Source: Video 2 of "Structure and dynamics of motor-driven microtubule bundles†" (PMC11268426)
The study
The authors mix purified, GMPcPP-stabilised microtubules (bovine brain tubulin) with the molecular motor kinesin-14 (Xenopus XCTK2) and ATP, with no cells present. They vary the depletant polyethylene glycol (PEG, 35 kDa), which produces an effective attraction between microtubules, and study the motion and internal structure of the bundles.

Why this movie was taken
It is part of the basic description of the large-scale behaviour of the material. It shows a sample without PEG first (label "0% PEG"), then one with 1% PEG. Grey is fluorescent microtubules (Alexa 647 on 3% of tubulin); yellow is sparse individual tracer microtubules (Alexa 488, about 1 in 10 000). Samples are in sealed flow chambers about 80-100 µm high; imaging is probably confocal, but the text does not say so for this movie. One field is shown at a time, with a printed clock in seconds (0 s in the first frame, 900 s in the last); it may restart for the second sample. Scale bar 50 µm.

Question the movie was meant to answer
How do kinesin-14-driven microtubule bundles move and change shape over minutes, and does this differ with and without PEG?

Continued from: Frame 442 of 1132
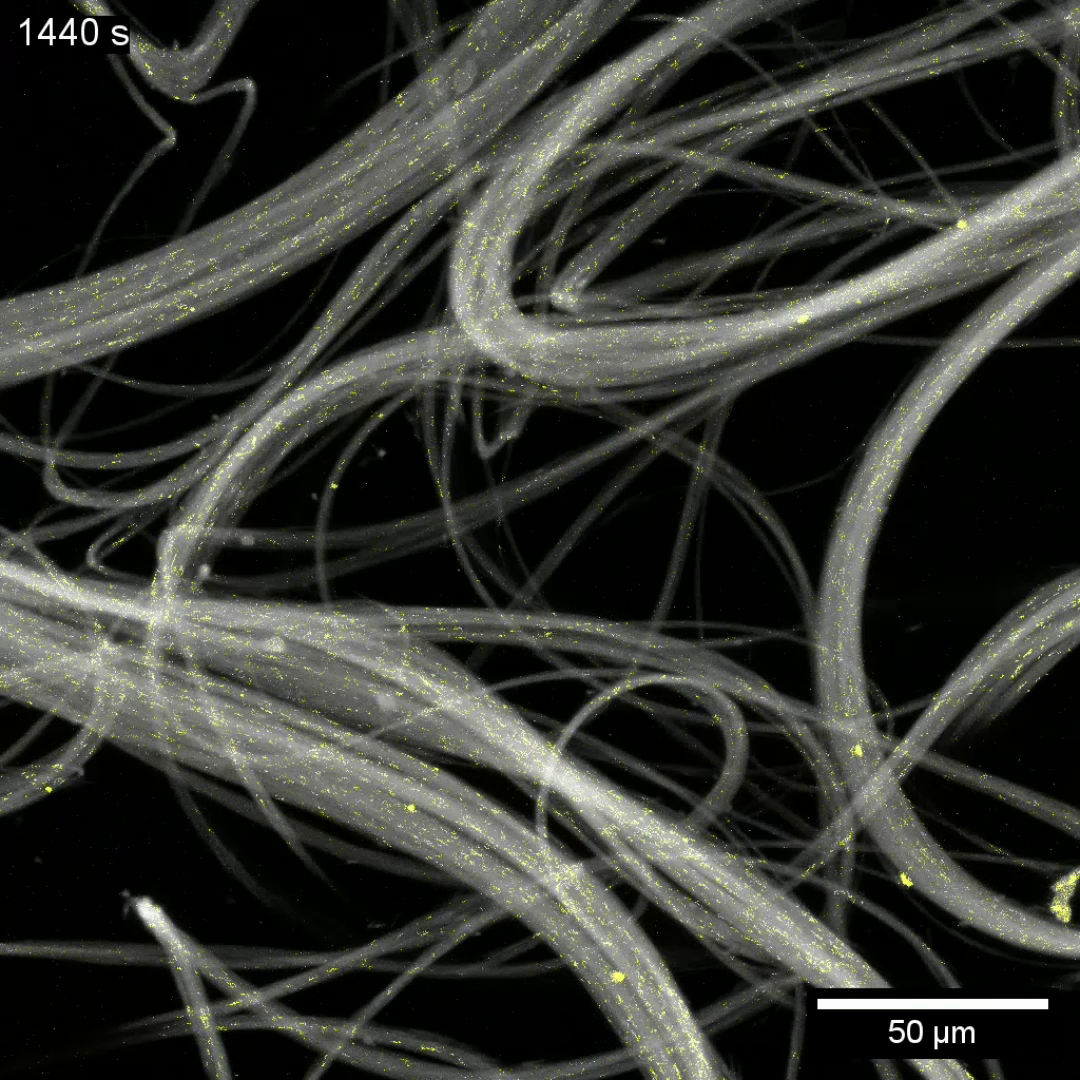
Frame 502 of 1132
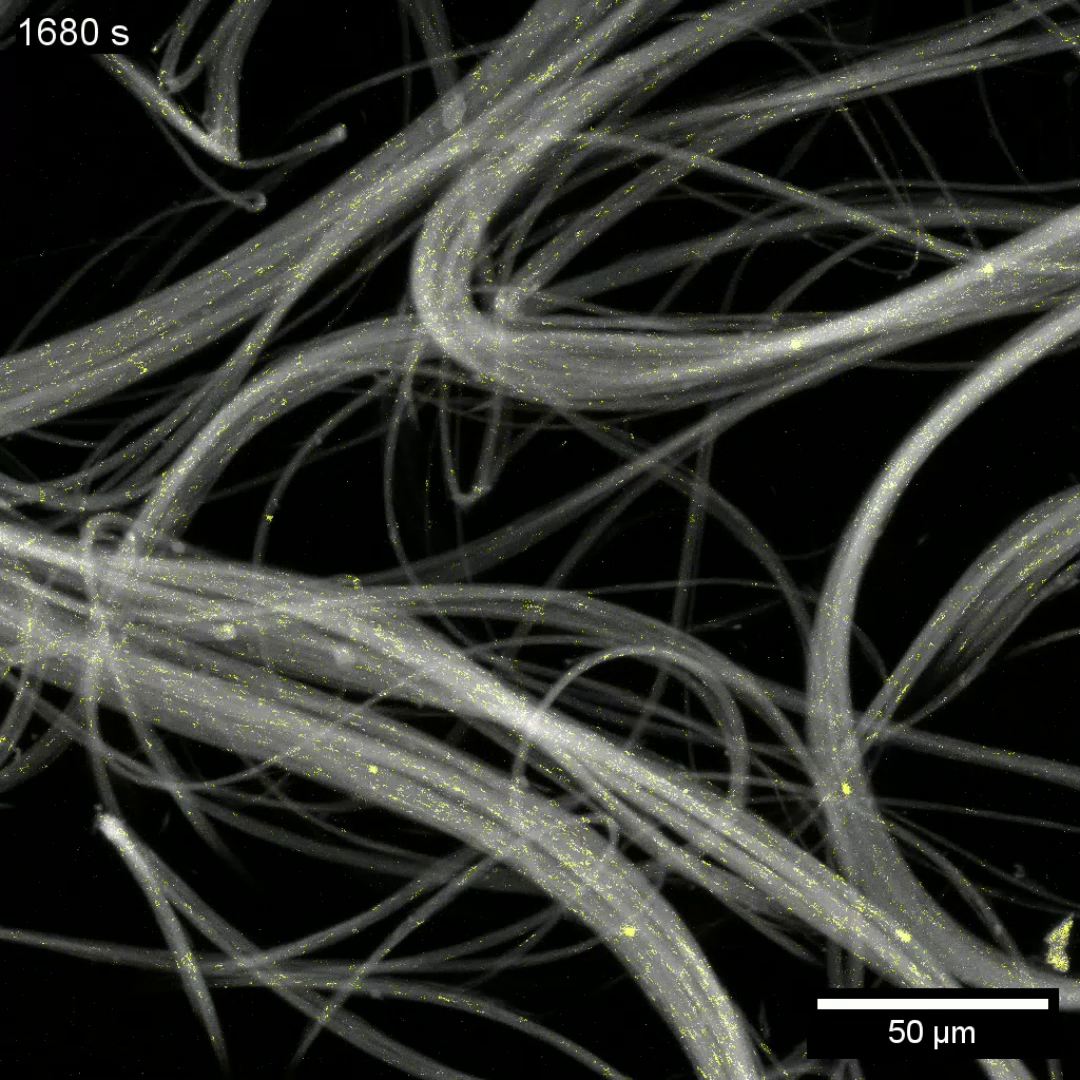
The motors are now stretching several bundles at once, so internal extension is not confined to one cable. Over four minutes, paired tracer clumps on the lower cable separate from about 58 to 62 to 66 µm. Along the cable leading into the S-bend, tracers nearest the bend move about 4 µm toward it every two minutes while those some 100 µm away hardly move, so this stretch lengthens about 6% per two minutes. The clumps on the wide cable, nearly stalled before, go from about 30 to 32 to 35 µm. Antiparallel sliding would give such gains, although the wide cable's second clump now lies where another bundle crosses, so that pair is less certain.

The added length still seems to go into folds: hairpin tips advance about 11–20 µm, and the thin kinked strands beside the upper cable are driven out about 22 µm into tight tips. The loop widens only from about 45 to 50 µm.

Long gaps open along the slanting lower cable, supporting real splaying under weak cohesion.

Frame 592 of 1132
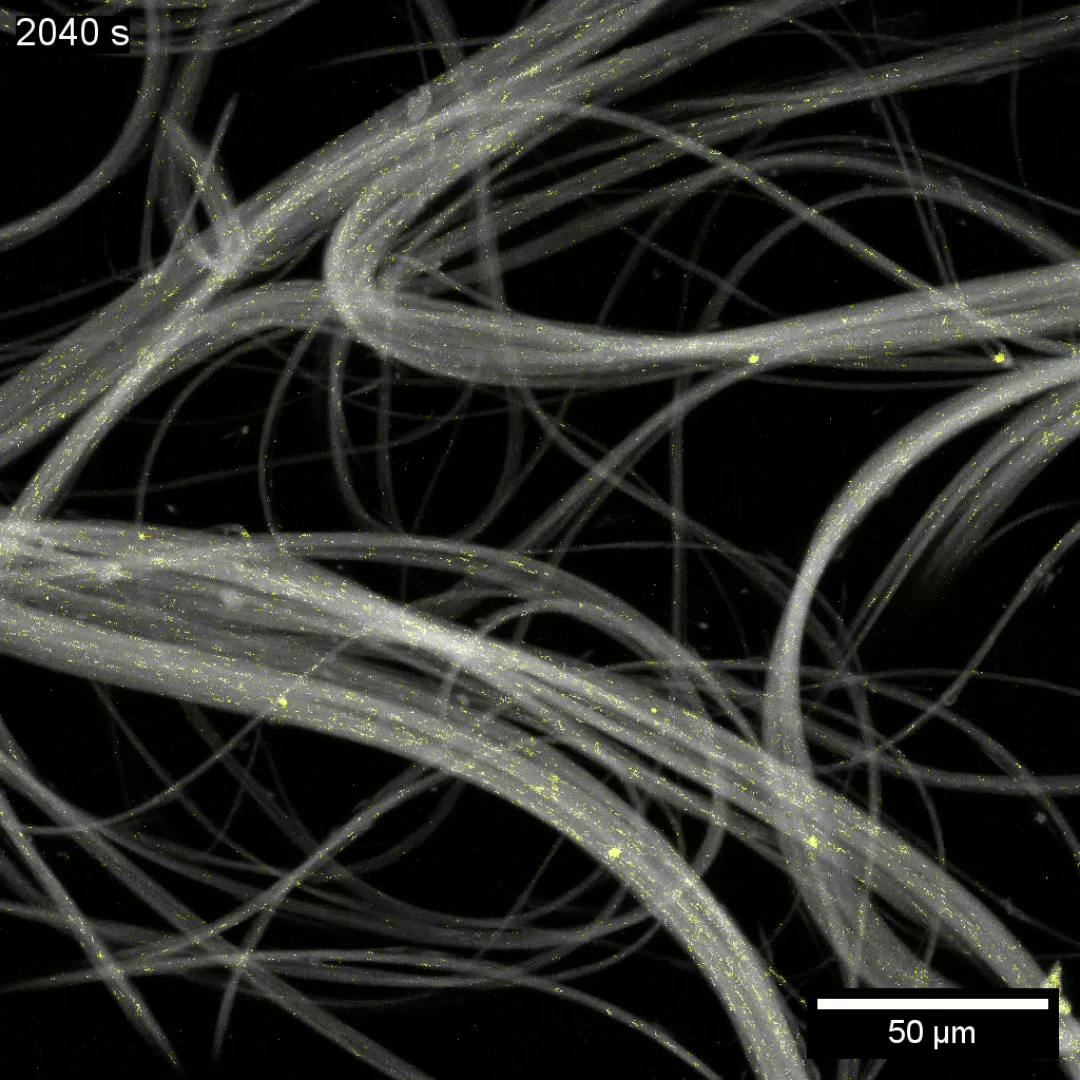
The motors keep extending the lower cable, and it shows no slowing: its tracer clumps separate from about 66 to 70, 75 and 79 µm, roughly 20% in these six minutes. One clump is carried along the axis more than twice as far as the other (about 23 against 10 µm), and the tracers between them move by steadily graded amounts. The stretch is therefore spread along the cable, rather than two strands slipping past each other at one place. Distributed antiparallel sliding is the likely cause, although pulling on the cable's ends could add to it. The wide cable's pair spread from about 35 to 38 µm before one became hidden.

Extra length still seems to go into bending: the S-bend advances about 19 µm and the loop widens from about 50 to 60 µm. The upper hairpin drives about 23 µm onto the upper cable but stays distinct, favouring overlap. A central hairpin instead opens into a broad U, so tight folds are reversible.

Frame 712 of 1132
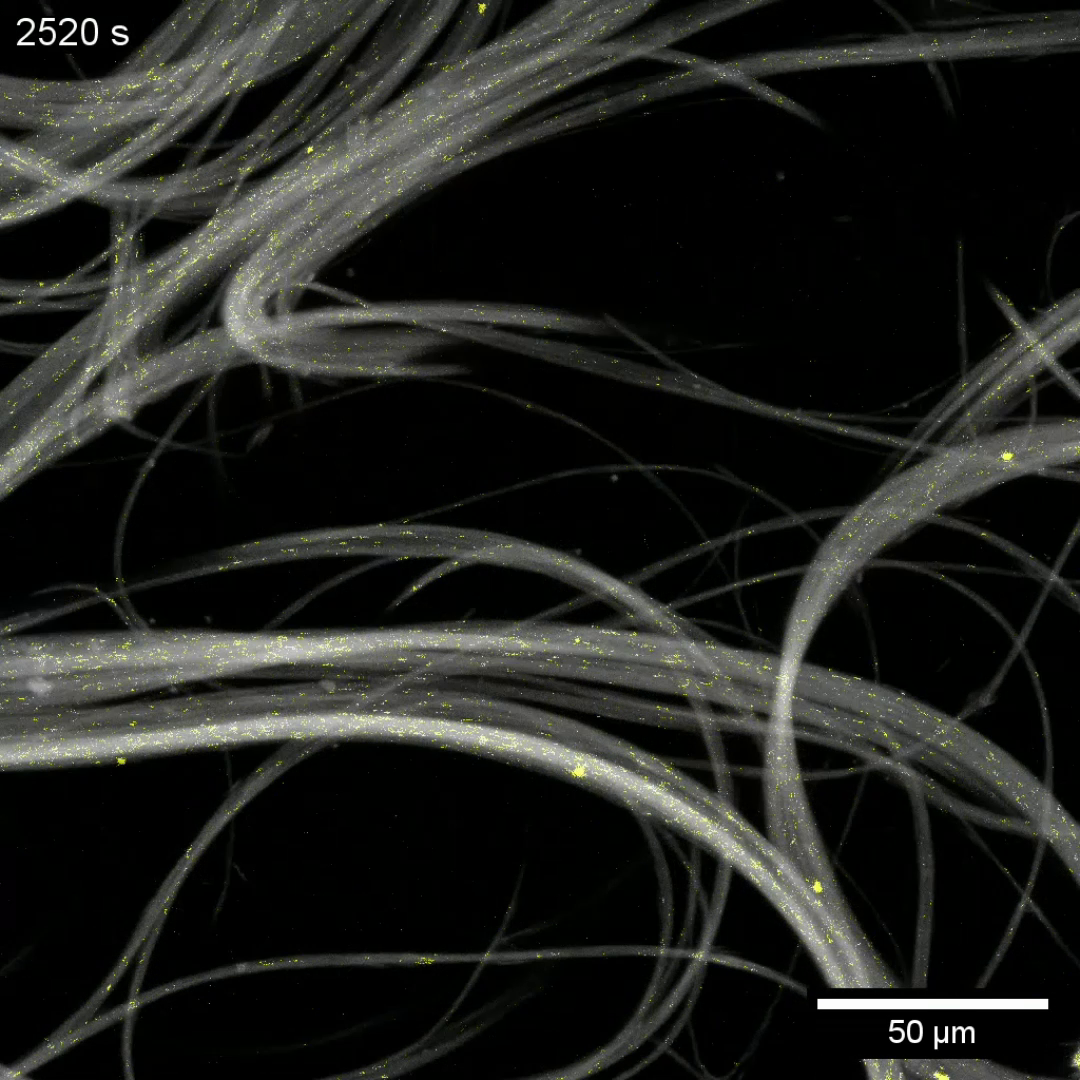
The motors are still stretching the lower cable at an unchanging rate. Its tracer clumps separate from about 79 to 84, 89, 94 and 99 µm, roughly 25% in eight minutes, as continued antiparallel sliding would give. The trailing clump now sits at the cable's very edge, so slippage on a crossing strand could add to this. The cable also looks narrower and brighter, so its strands have probably drawn together or stacked in depth.

The lower cables reverse their earlier rise and sink about 25 µm at one end, while bundles from outside the field push in above. An arched strand lying on them stays behind, leaving a gap of about 15 µm. It may have unzipped from them, or only overlapped them in depth.

In the last two minutes the cable feeding the S-bend and many thin strands far apart in the field vanish together, leaving soft, fading ends, while the remaining bundles keep their brightness and course. The S-bend keeps its steady advance (about 20 µm overall) without recoil. Loss of one layer of the imaged depth explains this far better than rupture of so many unconnected bundles at once.

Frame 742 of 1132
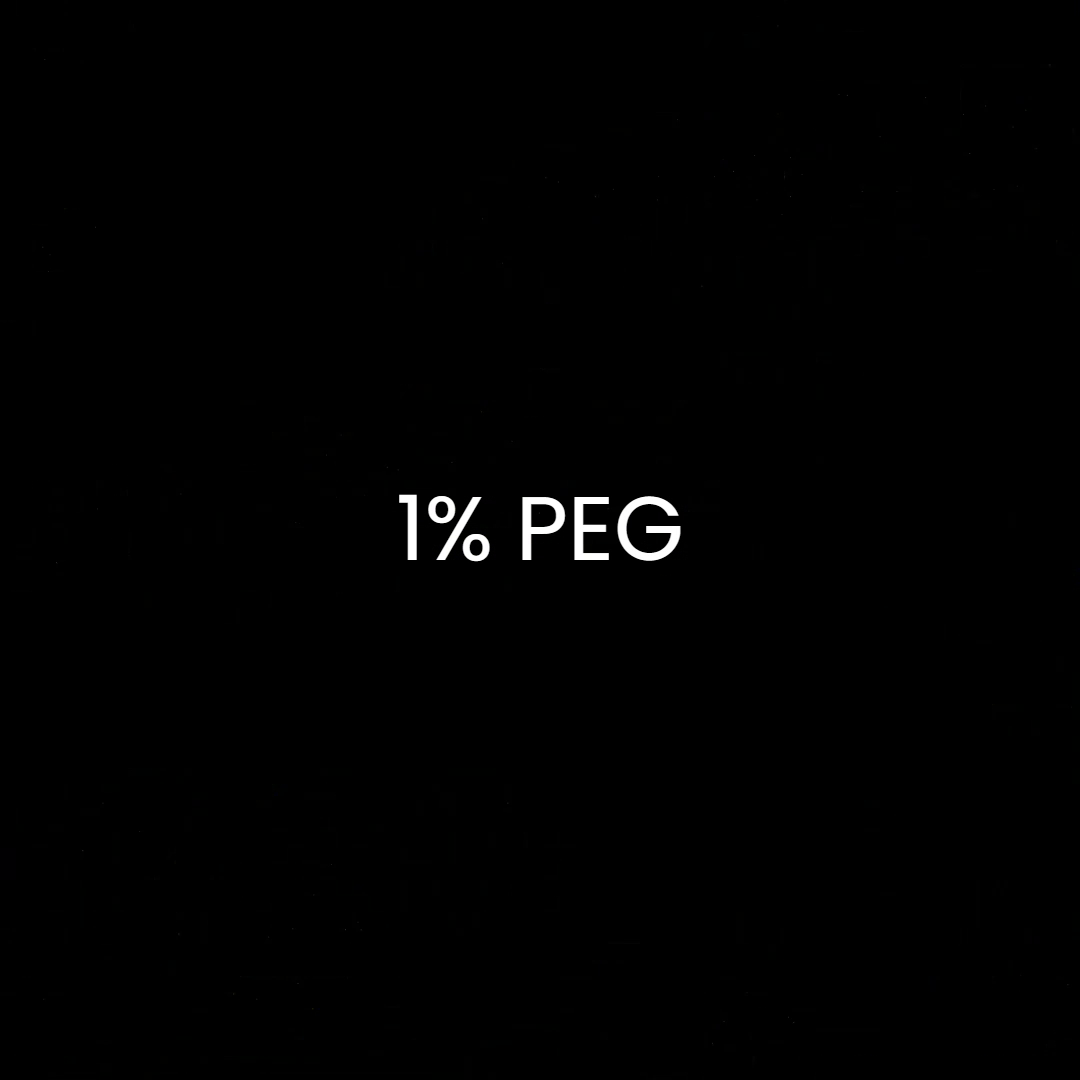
The system did not visibly change: the PEG-free network stays at its 2520 s state until the film cuts to the 1% PEG label, so the sudden black is an edit, not a collapse. Kinesin-14 was still stretching and bending this network up to its last recorded minutes, with no sign of running down.

What follows is a separate sample, not this network after adding PEG. PEG coils are excluded from the narrow gaps between neighbouring microtubules, so osmotic pressure pushes the filaments together (PMC8264947), whatever their polarity. In kinesin-1 active networks, such depletion usually supplies the bundling (PMC9958361); here the motor bundled filaments without it, so PEG adds a second source of cohesion. I would guess that it makes bundles more compact and less prone to peel or splay. Its effect on speed is harder to predict, since closer packing could engage more motors but also raise friction between sliding filaments.

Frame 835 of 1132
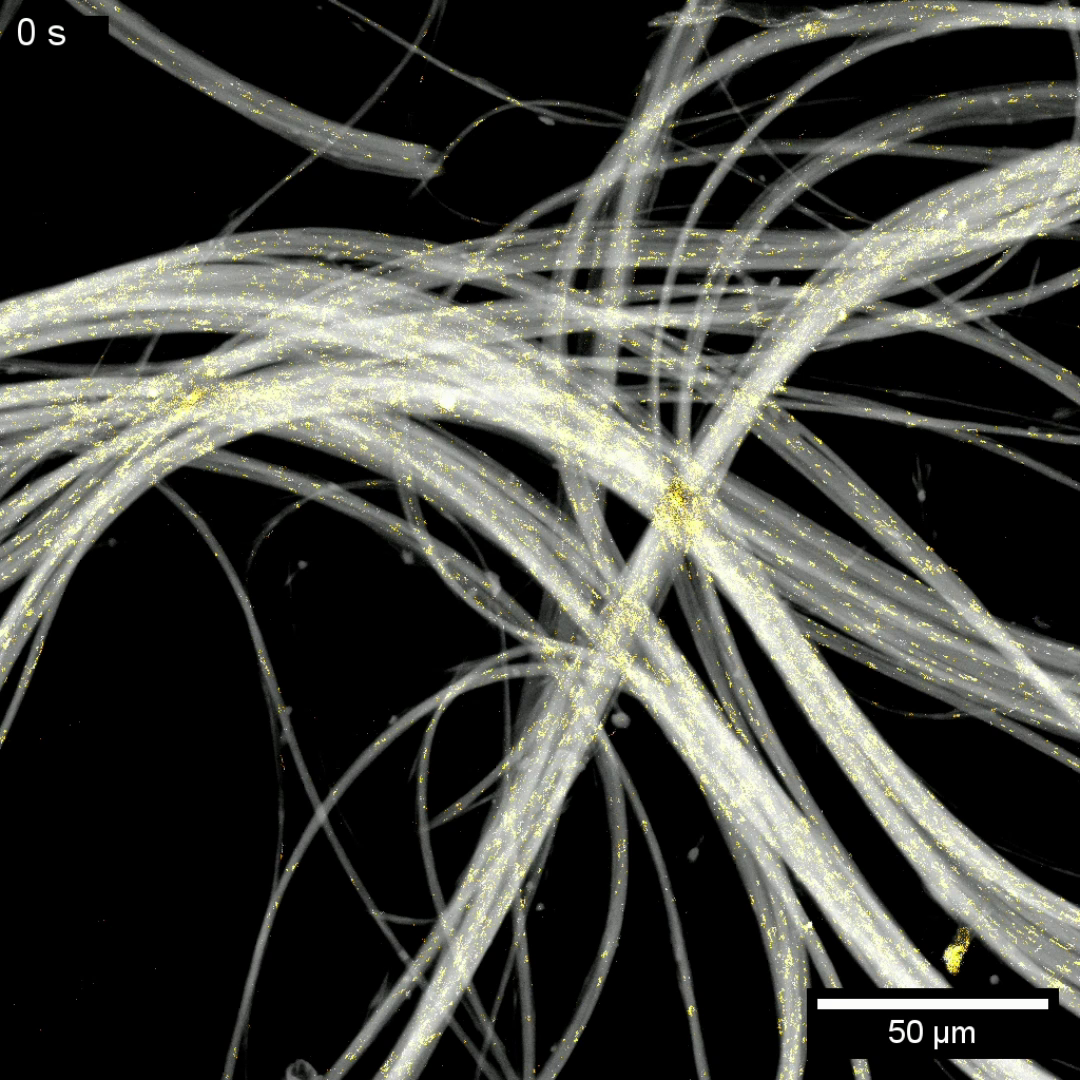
This separate 1% PEG sample starts as an already bundled network, with kinesin-14 crosslinking and PEG depletion presumably both holding the filaments together. Nearly all the labelled tubulin again lies in bundles, from strands about 2 µm wide to cables of roughly 15-20 µm. They curve mostly in broad arcs, without the many tight hairpins of the PEG-free field. Depletion may stiffen them by coupling neighbouring filaments, but sample age or loading could also differ, and one frame cannot show activity.

My guess that PEG would prevent splaying is not clearly supported: several cables fan into strands with gaps between them, although layers at different depths could look similar.

Tracers lie mainly along bundle axes. They crowd where two cables cross, yet both cables continue through, with no radial array to suggest an aster, so overlap or a tracer aggregate is likelier. One bundle ends bluntly, either broken or leaving the imaged depth.

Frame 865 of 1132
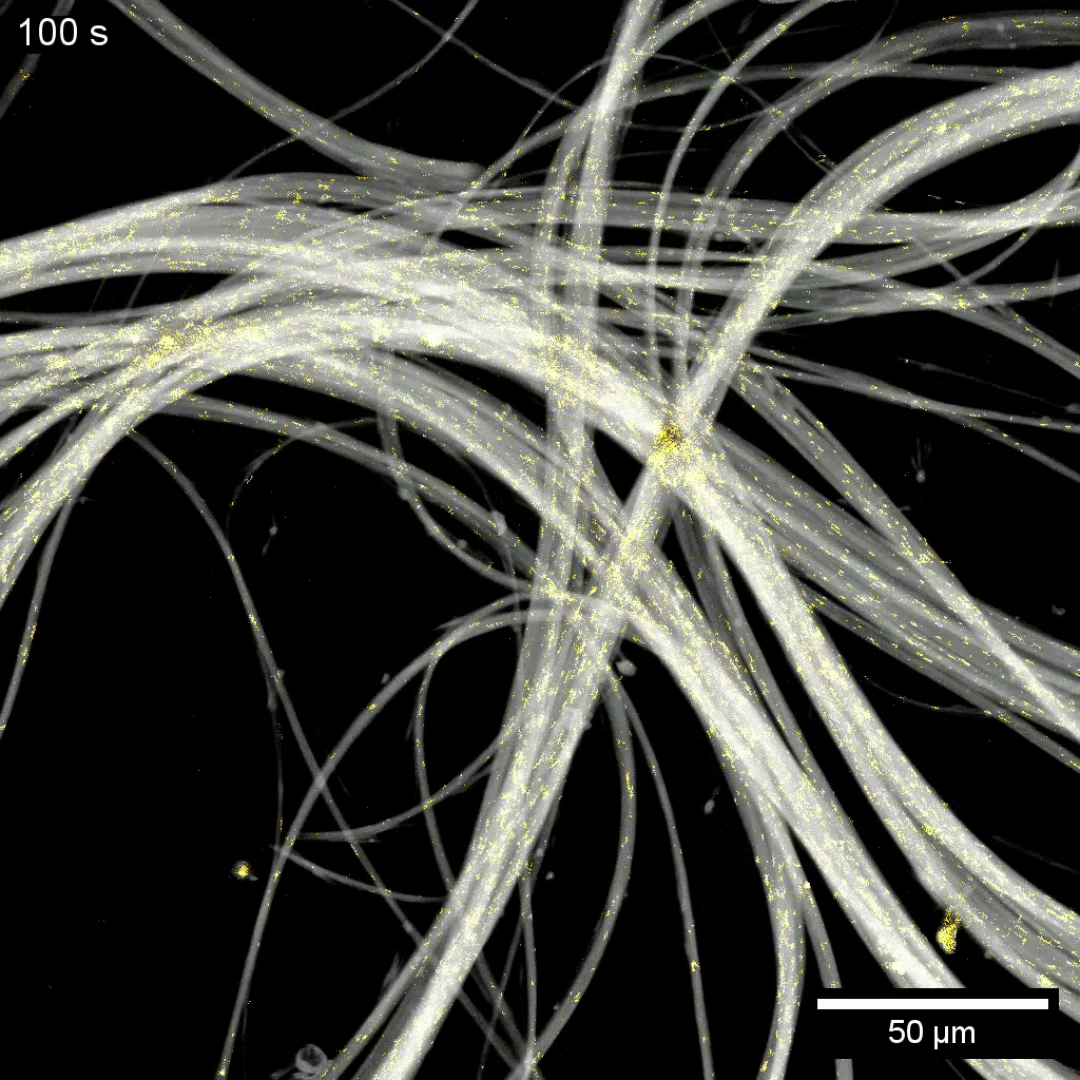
Kinesin-14 keeps this network active with 1% PEG present: in 100 s the main arch and the cables above it rise about 13–18 µm, or roughly 8–10 µm per minute, at least as fast as the quickest PEG-free movement. Depletion attraction has clearly not jammed sliding. The lower-right cables shift only about 5 µm or less and the thin strands below hardly move, so uniform drift is excluded.

The diagonal cable below the crossing is being stretched. Its tracers move about 12 µm along its axis near the crossing, falling smoothly to about 5 µm near its foot, so some 100 µm of cable lengthens by 6–8%. Distributed antiparallel sliding would produce this, although the rising arch could also be pulling it out. Bright clumps along the arch move from about 55 to 58–59 µm apart, but a neighbouring spot on it gains only about 1 µm, so extension there is less clear.

The blunt-ended bundle advances about 10 µm and meets the rising arch, without evident fusion. Steep strands shift sideways and a gap opens beside the diagonal cable, so PEG does not prevent separation. The tracer crowd travels with its crossing, fitting an aggregate or a local attachment.

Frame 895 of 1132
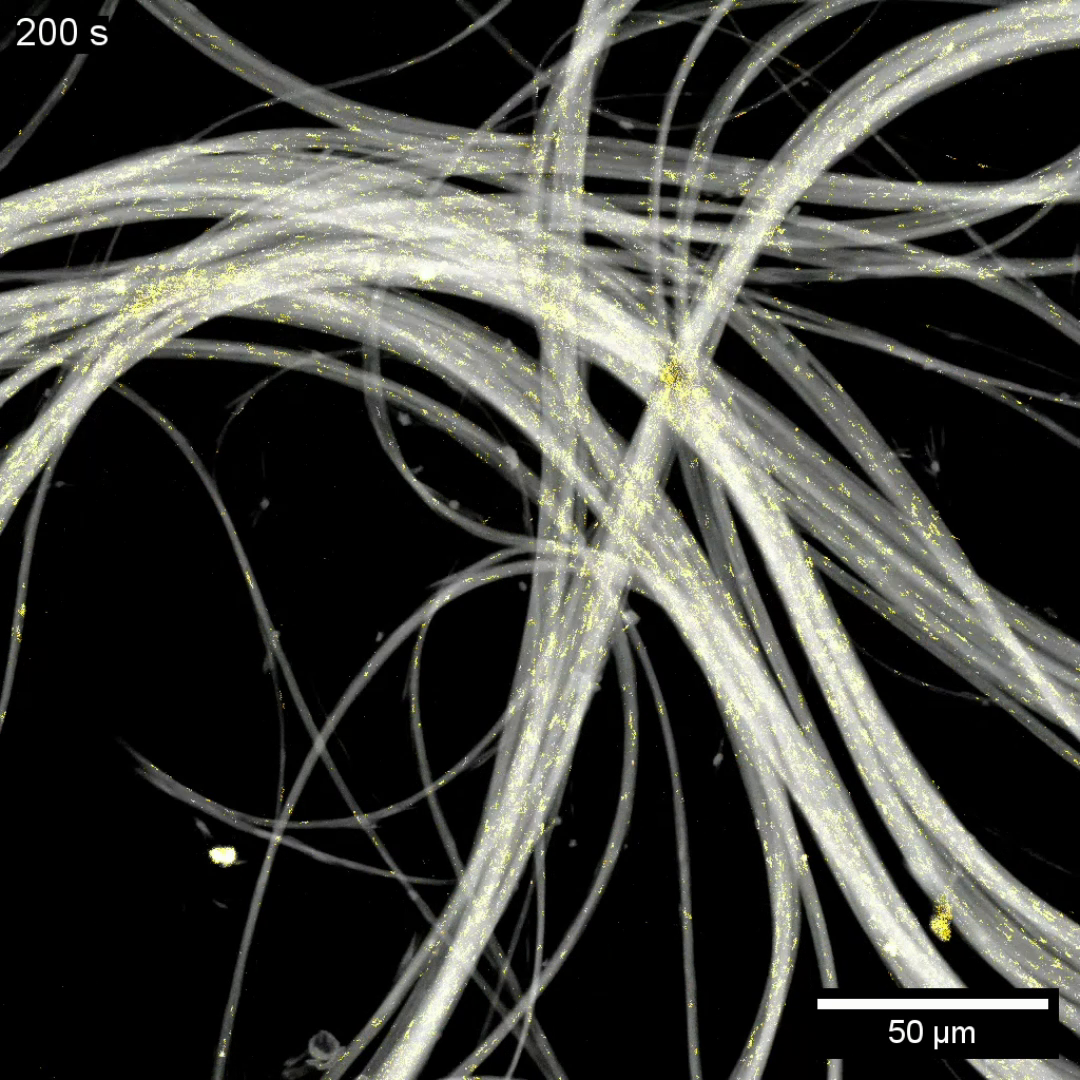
Kinesin-14 keeps bowing the 1% PEG network outward at an undiminished pace: the arch and the tracer crowd at its crossing rise another 14 µm or so in 100 s, about 8 µm per minute. The lower-right cables shift only 3-4 µm and the lower strands mostly hold place, so the network is deforming around slower regions. The movement is coherent across many crossing cables, so transmitted stress, perhaps from outside the field, probably matters as much as local sliding.

The diagonal cable spans this difference by stretching. Its tracers again move about 12 µm along the axis near the crossing and 4–5 µm near the foot, adding about 5% to its length. Bright spots along the arch separate only about 2 µm over 60 µm, so extension there is slighter. The dense tracer patch on the arch's shoulder becomes more diffuse, consistent with filaments sliding past one another, or with a depth change.

Below, two thin strands now reach about 35-45 µm farther into open solution, while the other end of one barely moves. Sliding or unfolding could lengthen them, but entry into the imaged depth is equally possible. The blunt-ended bundle now overlaps the upper cables; fusion remains unresolved.

